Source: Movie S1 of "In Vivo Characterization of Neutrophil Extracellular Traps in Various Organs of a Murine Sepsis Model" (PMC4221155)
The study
The authors use multiphoton microscopy in living, anaesthetised mice to look for neutrophil extracellular traps (NETs; released DNA carrying histones and granule proteins) in several organs during sepsis, and to examine their relation to platelets, leukocytes and vessel walls.

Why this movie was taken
It belongs to the description of postcapillary venules of the exteriorized cecum, where leukocytes often interact with the vessel wall. CAG-EGFP transgenic mice were given LPS (20 mg/kg, intraperitoneal) and imaged about 24 h later. Green is EGFP; in the paper's isolated blood cell images, large round green cells are leukocytes and smaller ones platelets. Red is an intravenous NET label: SYTOX Orange (DNA; can also stain nuclei of non-viable cells), or Alexa Fluor 594 anti-histone or anti-neutrophil elastase antibody; which one was used here is not stated. Single merged two-colour panel. The printed clock runs from about 15.7 to 37.3 s. Scale bar 20 µm.

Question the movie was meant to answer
Is red-labelled material present in the venule of a septic mouse, and if so, what is its form, where is it relative to cells and the vessel wall, and does it change over time?

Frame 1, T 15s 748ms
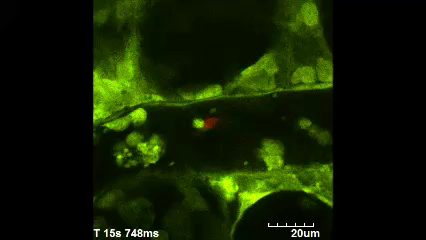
This is a postcapillary venule of the mouse cecum, about 30 µm wide, where slow flow and endothelial adhesion molecules let leukocytes leave the stream. Normally leukocytes tether, roll and, during inflammation, arrest and crawl out, while platelets pass with little adhesion. EGFP marks the vessel wall, surrounding tissue, leukocytes and platelets; plasma and erythrocytes give little signal, so the lumen looks dark. The large dark spaces outside, with thin EGFP rims, are probably adipocytes.

About 24 h after LPS, leukocytes are associated with both sides of the venule: rounded cells lie along the upstream or downstream end of one wall, and a clump about 10 by 14 µm projects from the opposite wall into the lumen. Nearby, a looser cluster combines leukocyte-sized bodies with bright 1–3 µm particles, probably platelets, suggesting a mixed aggregate. One still cannot separate firm adhesion from rolling or passing cells.

The NET label marks one compact body, roughly 5–6 µm across, in mid-lumen against a small EGFP-positive cell or fragment. It forms no evident strand or wall-attached sheet here. It could be a NET fragment or, if the label is SYTOX Orange, the nucleus of a dying cell. Later frames will test whether it stays, moves or changes shape.

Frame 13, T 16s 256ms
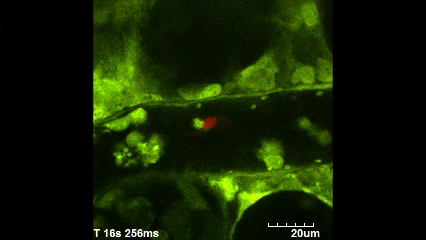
Blood is still moving through this venule while the leukocytes and the NET-labelled body are held against it. Single EGFP particles of about 2 µm, probably platelets, occupy new places along both walls within a quarter to half a second, so most are passing rather than adhering; the sampling is too coarse to follow one or to give flow direction. Their position near the endothelium fits margination, in which erythrocytes push platelets outward, as known from other vessels.

The wall-associated leukocytes, the projecting clump and the mixed aggregate all stay put. Passing cells are therefore ruled out, and even slow rolling at about 5 µm/s should have shown a shift of 2–3 µm, so firm arrest is likely.

The NET-labelled body and its small EGFP partner also keep their place and shape. Because it looks free in mid-lumen yet does not drift, it is probably anchored to the wall or to adherent cells above or below this optical plane. Immobility alone cannot distinguish a NET from a dying adherent cell.

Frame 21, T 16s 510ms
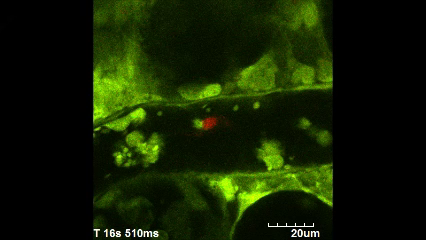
Flow and adhesion continue side by side. Most platelet-sized particles near both walls are again in new places a quarter of a second later, yet one beside the projecting leukocyte clump has kept its position against the endothelium. It is probably an adherent platelet, caught where the clump slows flow or offers binding sites. Two dimmer rounded cells in mid-lumen, joined by a faint EGFP bridge, also hold still like the NET-labelled body, which strengthens the idea that seemingly free objects are attached above or below this plane.

The NET-labelled body and its EGFP partner do not move. One correction: the label is not strictly compact, because weak signal reaches about 5 µm beyond the body, with a fainter trace under its partner. Both were already present, so this is not new release. Extracellular chromatin slightly out of focus could produce this, but so could a leaking dying cell or blur.

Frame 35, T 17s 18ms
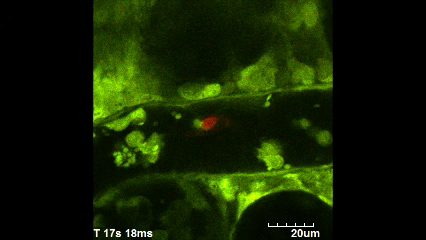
Platelets keep streaming along the endothelium past arrested leukocytes. Near the wall opposite the projecting clump, the particles seen half a second ago have been replaced by two pairs. One of these pairs includes a thin body about 3 µm long beside a round one, which fits a discoid platelet seen edge-on, though motion during the scan could also stretch it. Quarter-second shifts of about 14 µm for one pair and 19 µm for the other can be matched tentatively, toward the mixed aggregate, at roughly 55–75 µm/s. This is the first hint of flow direction, but swapped identities remain possible.

The platelet at the base of the clump still holds its place, so its adhesion is now better supported.

The NET-labelled body and its EGFP partner do not shift. The weak signal on both sides recurs in the same places, one part looking like a faint streak about 9 µm long, roughly along the vessel. That persistence makes noise unlikely and would suit a flow-aligned chromatin strand, but does not exclude material leaking from a dying cell. No growth or release is visible.

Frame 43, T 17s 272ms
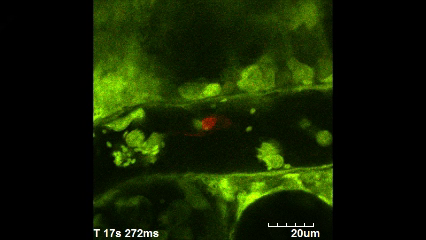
The NET-labelled object now looks more like a body with a thin thread than a single compact nucleus. The faint streak under its EGFP partner resolves into a line about 11 µm long, running along the vessel toward the mixed aggregate, and a diffuse veil reaches about 7 µm from the body's other side. A filament like this favours extracellular chromatin, though a dying cell can also spill DNA. It is probably not fresh release: arrested leukocytes and cells outside the vessel have been changing outline as the thread sharpens, so gut or breathing movement probably shifted the optical plane.

Platelets still flow by. One along the wall opposite the clump lies about 20 µm further toward the aggregate, close to the 19 µm step matched there before, so a speed near 75–80 µm/s and this flow direction gain some support. The platelet at the clump's base stays adherent. Several platelet-sized particles now show at the mixed aggregate's edge; they could be new arrivals or attached platelets brought into focus.

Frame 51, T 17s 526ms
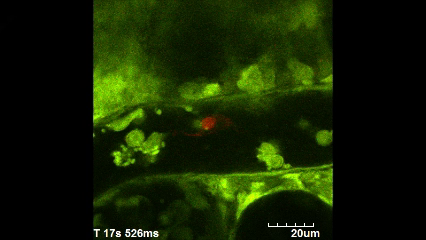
The mixed aggregate keeps some platelets and not others. A platelet-sized particle on its inner edge and another under the elongated leukocyte hold their places, so both are probably attached. A free particle beside the aggregate and a thin one against its round leukocyte are gone, either swept away or out of focus. Along the opposite wall, the platelet followed since 16.8 s has a match about 16 µm further on, making three successive steps in one direction. Flow therefore probably runs from the clump toward the aggregate, although the other new particle there fits more than one pairing.

The NET-labelled body still does not move, while its surroundings look more filamentous. The thread now continues faintly toward the aggregate, making it about 15 µm long, and the veil on the other side resolves into thin curved lines. Filaments on both sides of an anchored body strengthen the case for extracellular chromatin, though a ruptured dying cell could still be its source. The clump's ragged outline also smoothed, so a small focal shift, rather than new release, probably explains the extra length.

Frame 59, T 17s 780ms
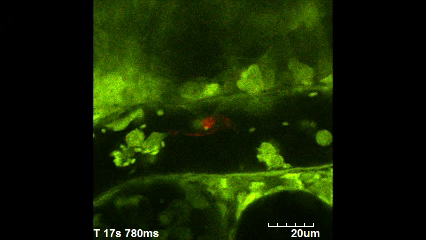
Platelets are travelling through the middle of the venule as well as along its walls: two particles about 2 µm long, 15 µm apart, now lie in the central lumen between the projecting clump and the opposite wall. My margination explanation therefore covers only part of the traffic. The platelet on the opposite wall moves on by another 13 µm or so, its fourth step toward the aggregate, so the flow direction is consistent. A platelet-sized particle at the elongated leukocyte's upstream edge lies within 1 µm of its previous place and is probably attached.

The NET-labelled body stays anchored but looks dimmer, patchier and less round, while the thread beneath it is sharper, now traceable in broken segments for roughly 20 µm, almost to the mixed aggregate. The clump's round cell lost its crisp rim and platelets at the aggregate became clearer, so the optical plane probably shifted again. If so, body and thread lie at different depths, and the body is not dispersing. The thread may link to the aggregate, as NETs can serve as a scaffold for platelets in other work (PMC5975482), but contact is not resolved here.

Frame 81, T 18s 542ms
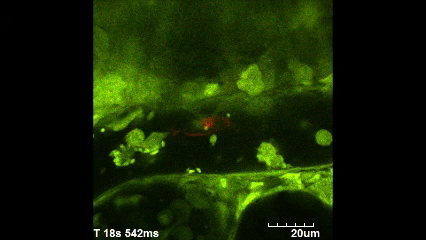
Flow direction is now better supported: blood probably runs from the projecting leukocyte clump toward the mixed aggregate. A small group of platelet-sized particles can be followed along the clump's wall, first as a pair, then with a third part visible, then as a loose group beyond the NET-labelled body. It moves about 6 µm in one quarter second and 10 µm in the next (roughly 25–40 µm/s), slow and close enough to the endothelium for transient tethering, though slow near-wall flow would suffice. A larger body, about 3 by 5 µm and possibly joined platelets, may move faster in mid-lumen, but its identity between images is less certain.

The arrested leukocytes and the platelet at the clump's base resist this flow. The NET-labelled body became smooth and bright, then patchy again, while the thread dimmed and sharpened; that reversal favours focal movement over dispersal or release. The thread, lying downstream of the body as an anchored strand would, now ends in a patch within 1–2 µm of the aggregate's tip, so attachment is plausible but unproven.

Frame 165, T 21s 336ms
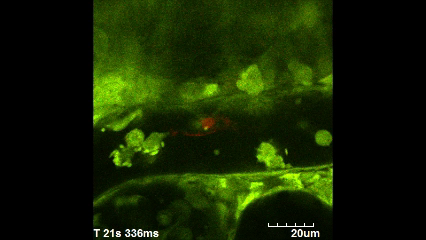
The venule is in a steady state: blood passes, while the arrested leukocytes and NET-labelled material stay put for almost three seconds. The larger mid-lumen body now has a convincing match, keeping its elongated form as it moves about 16 µm toward the mixed aggregate in a quarter second (roughly 60 µm/s). A platelet-sized particle nearer the wall covers about 10 µm in the same time, as drag beside endothelium would produce. At the clump's base a second, dimmer platelet is now separable about 2 µm upstream of the one pressed against the clump, and it holds in every image from 19.3 s.

The NET-labelled thread, body and veil look like one structure. The thread passes beneath the body and the veil closes into a filament loop about 7 µm wide on the upstream side, without net growth or drift, so nothing suggests ongoing release. A platelet-sized EGFP spot stays fixed at the body's lower edge, probably an attached platelet or cell fragment. Two faint EGFP lines run steadily from the nearer wall to the body and could help anchor it, or be folds of the wall.

Another platelet-sized particle comes within about 3 µm of the thread's downstream end but is gone half a second later, so no capture is seen. The thread's link to the aggregate remains unproven.

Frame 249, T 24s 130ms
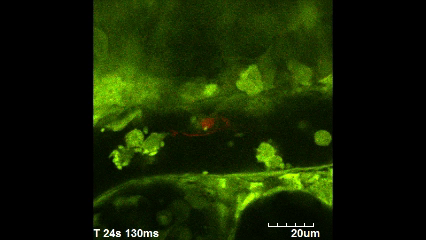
Platelets arrive unevenly while the arrested leukocytes hold their places: the lumen is nearly empty around 22 s, then at least five platelet-sized particles appear at 23.1 s and again half a second later. Passing traffic may depend on local packing by erythrocytes as well as on flow.

The mixed aggregate is held but not rigid. One platelet on its most downstream cell appears to shift about 3 µm along that cell's edge early on, then stays there, perhaps pulled by flow; detachment and replacement is possible. A particle newly beside the round leukocyte cannot yet be called adherent. Beside the wall-associated leukocytes further downstream, another platelet-sized particle has kept its place since about 18 s, and both platelets at the clump's base remain, so platelets are retained near leukocytes at several sites.

A platelet-sized particle beside the EGFP partner of the NET-labelled body lies where another lay half a second earlier. The image between them shows that place empty and a particle about 9 µm upstream, so successive platelets probably follow the same path past the body at about 40 µm/s rather than tethering there. A larger EGFP particle passed near the thread without being retained. The NET-labelled body, thread and veil show no lasting change.

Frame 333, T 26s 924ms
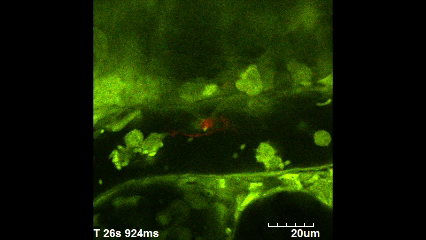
The base of the clump is a site where platelets meet adherent platelets, although lasting recruitment is not shown. Two platelets are already held there, one pressed against the clump and one about 2 µm upstream. Between 25.1 and 25.4 s the upstream one moved about 1 µm away from the wall, and it then stayed there, later looking elongated, so it probably tilted in the flow or changed its foothold. At about 26.4 s one or two extra platelet-sized bodies touched its upstream side, and another lay along the clump's upper edge; within half a second all had gone. These contacts came after the shift, so they did not cause it.

The particle beside the aggregate's round leukocyte slid about 5 µm over that cell in a quarter second and was then lost, so contact there was brief. A curved EGFP body about 6 µm long now lies upstream near the far wall, possibly a stretched platelet or cell fragment.

A platelet lies within 1–2 µm of the thread, but capture is not shown. The NET-labelled body, thread and veil persist without net change, and the spot on the body's lower edge remains attached.

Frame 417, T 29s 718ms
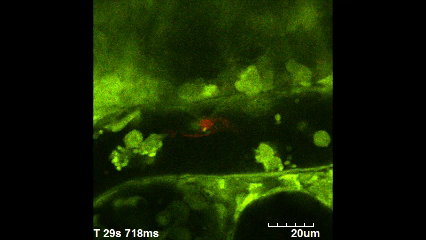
Platelets keep passing the adherent cells, some in steps. A thin platelet-sized particle beside the wall downstream of the clump appears to keep its place for a quarter second and then lies about 14 µm farther along in the flow direction, which suggests a brief tether, although replacement by another is possible. A rod-shaped platelet moves up the clump's upstream face to its free tip at 28.2 s and is about 13 µm beyond it a quarter second later, so it follows blood deflected around the clump and is not captured. A curved EGFP body about 6 µm long passes between the NET-labelled body and the far wall and crosses the round leukocyte without being held. The platelet near the thread also left.

The upstream platelet at the clump's base keeps its new position. From about 29 s a bright body extends from its inner neighbour toward the wall, perhaps a further platelet or a turn of the first. By 29.7 s other platelet-sized particles lie just upstream, one near the endothelium, but they are too recent to call adherent.

The NET-labelled body, thread and veil remain without net change. Two faint EGFP lines still run from the body to the nearer wall. Their persistence suggests real structures, perhaps membrane tethers or cell processes that anchor it, but they may belong to the wall.

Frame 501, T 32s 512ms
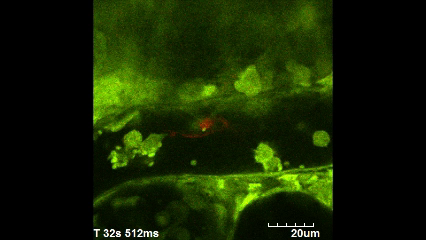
The mixed aggregate now appears to catch a platelet. A sharp platelet-sized particle is present under the elongated leukocyte at 32.3 s, where only a dim blur lay at 32.0 s, and it is still there at 32.5 s. The leukocyte and surrounding tissue did not change, so arrival is likelier than a focal shift; a particle moving along that side of the venule at about 65–75 µm/s is a plausible match. At 30.5 s another platelet-sized particle touched the inner edge of the aggregate's downstream cell, and the platelets on that cell settled into a new arrangement that has lasted since. A similar brief contact makes this cell look broader at 32.5 s.

At the clump's base the upstream platelet still keeps its place, as it has since about 19 s, so it is a long-held platelet and not a new capture. It probably binds the endothelium or an unseen tether from the clump. The particle that lay beside it near the endothelium at 29.7 s did not stay.

Elsewhere, platelets arrive in bursts and leave, with four passing between the NET-labelled body and the aggregate at 31.5 s and only one there half a second later. None stays on the thread. The NET-labelled body, thread and veil stay anchored, without net growth or loss.

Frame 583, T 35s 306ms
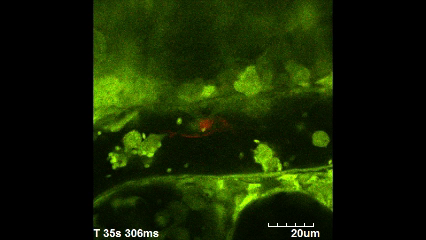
The NET-labelled material may briefly slow a platelet. After a lull near 33 s, a platelet passes within 1–2 µm of the loop on the body's upstream side, and a plausible match lies in the thread's gap half a second later, about 18 µm downstream. A platelet-sized particle then shifts by only 1–3 µm per quarter second between 34.3 and 34.8 s, before lying 9 µm farther on. That is roughly 5–10 µm/s where others pass at 25–75 µm/s, so a transient tether is possible, though a dim particle at another depth or a chance sequence of platelets could look similar. It did not become arrest. Body, thread and loop have now stayed anchored for almost 20 s without net growth or loss, as expected of NET material already formed.

The platelet caught under the elongated leukocyte has been held for 3 s and has slid about 2 µm downstream, perhaps on a tether. The one upstream of the clump keeps its place, though dimmer. A rod-shaped platelet has moved up the clump's face to its free tip, and another lies between the aggregate's two larger leukocytes; both are too recent to call adherent. The aggregate's most downstream cell lost the particle on its inner edge but keeps the new arrangement of its platelets, which argues for real rearrangement rather than a passing focal shift.

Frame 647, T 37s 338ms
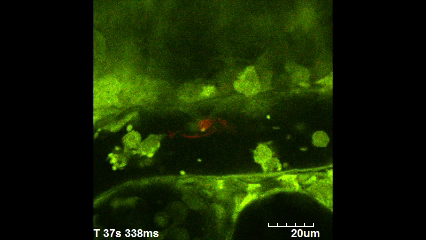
Flow and selective adhesion continue to the end. A platelet near the wall downstream of the clump can be traced tentatively in a stop-and-go path: about 14 µm in a quarter second, almost none in the next, 6 µm in the next, then none. Pauses of this kind fit short-lived tethers to the endothelium, but two images at rest cannot prove adhesion.

The rod-shaped platelet at the clump's tip and the one between the aggregate's leukocytes left within a quarter second. Another now touches the round leukocyte, too recently to judge. The platelet under the elongated leukocyte was held for over 4 s and disappears between 36.6 and 36.8 s while the leukocyte looks unchanged, so it probably detached. The platelet upstream of the clump remains, dim, after about 18 s, and the one beside the downstream wall leukocytes has stayed about as long.

Platelets pass the NET-labelled body at roughly 50 µm/s without being held. Over almost 22 s, body, thread and upstream loop stay anchored with only reversible changes. This fits preformed NET material better than active release, though a dying cell's chromatin remains possible, and neither wall attachment nor contact with the aggregate is resolved.

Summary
In this septic cecal venule, leukocytes hold firm against flowing blood while most platelets pass by. Leukocytes along the wall, in the projecting clump and in the mixed leukocyte–platelet aggregate stay put from 15.7 to 37.3 s, apart from a slow drift of about 1–2 µm shared with the tissue. Flow runs from the clump toward the aggregate: platelets that can be followed through four or more images all move this way, mostly at about 25–75 µm/s (median near 50), without a clear difference between wall and mid-lumen.

NET-labelled material is already present at 15.7 s as a body about 5–6 µm across, with faint traces beside it by 16.0–16.5 s. A thread and an upstream veil sharpen until about 18.5 s. Tissue outlines change over the same time, so a focal shift explains this better than release. The material then persists without net growth or loss.

Platelet retention is selective. Two platelets stay at the clump's base, the upstream one separately visible from 19.3 s to the end; another stays beside the downstream wall leukocytes from about 18 s, and several remain on the aggregate. One more is probably caught under the aggregate's elongated leukocyte at 32.3 s and lost after about 4 s.

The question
The movie answers this partly. NET-labelled material is clearly present in the lumen at every time shown: a body with an attached EGFP spot, a curved thread running downstream for roughly 20 µm in broken segments, and, on the upstream side, a veil that resolves into a filament loop about 7 µm wide (18.5, 29.7 and 37.3 s). It lies beside a small EGFP-positive cell or fragment. The thread ends within 1–2 µm of the aggregate, and two faint EGFP lines run from the body to the nearer wall from about 18 s onward. It resists flow, moving only about 1 µm with the tissue in 20 s, whereas the labelled body in this study's movie of circulating DNA (Movie S5) travels about 14 µm in 10 s. Stable, preformed, anchored NET material fits best. In mouse liver, von Willebrand factor helps hold NETs on the wall (PMC4389265); nothing here reports the anchor. The single plane does not resolve attachment to wall or aggregate. Without a known label or second NET marker, chromatin from a dying cell remains possible.

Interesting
First, platelets pass the NET-labelled material without lasting capture, apart from the spot already on it and one particle that may slow at the thread for half a second (34.3–34.8 s). Yet platelets stay beside leukocytes for 4 to about 19 s. Adherent leukocytes may be the stronger platelet trap here, although NETs can serve as a platelet scaffold (PMC5975482) and platelets crowd around labelled bodies in this study's Movie S6. Confidence is low to moderate, given few events and one plane. Fast volumetric imaging with a platelet marker, with and without P-selectin or PSGL-1 blockade, could test this.

Second, the aggregate's most downstream cell is studded with platelet-sized particles that rearrange around 30.5 s, while its neighbours carry fewer. It could be a more activated neutrophil, or flow could sweep platelets into its lee. Alternatively, the particles could be the cell's own fragments. Confidence is moderate for the pattern, low for the cause. CD41, Ly6G and a death marker would separate these.

Third, the thread points downstream toward the aggregate and could help anchor it. Confidence is low. A z-stack would test contact, and intravenous DNase during imaging would show whether the thread dissolves and the aggregate moves; a DNA dye is needed for this, because histones can stay on the wall after DNase (PMC4389265).

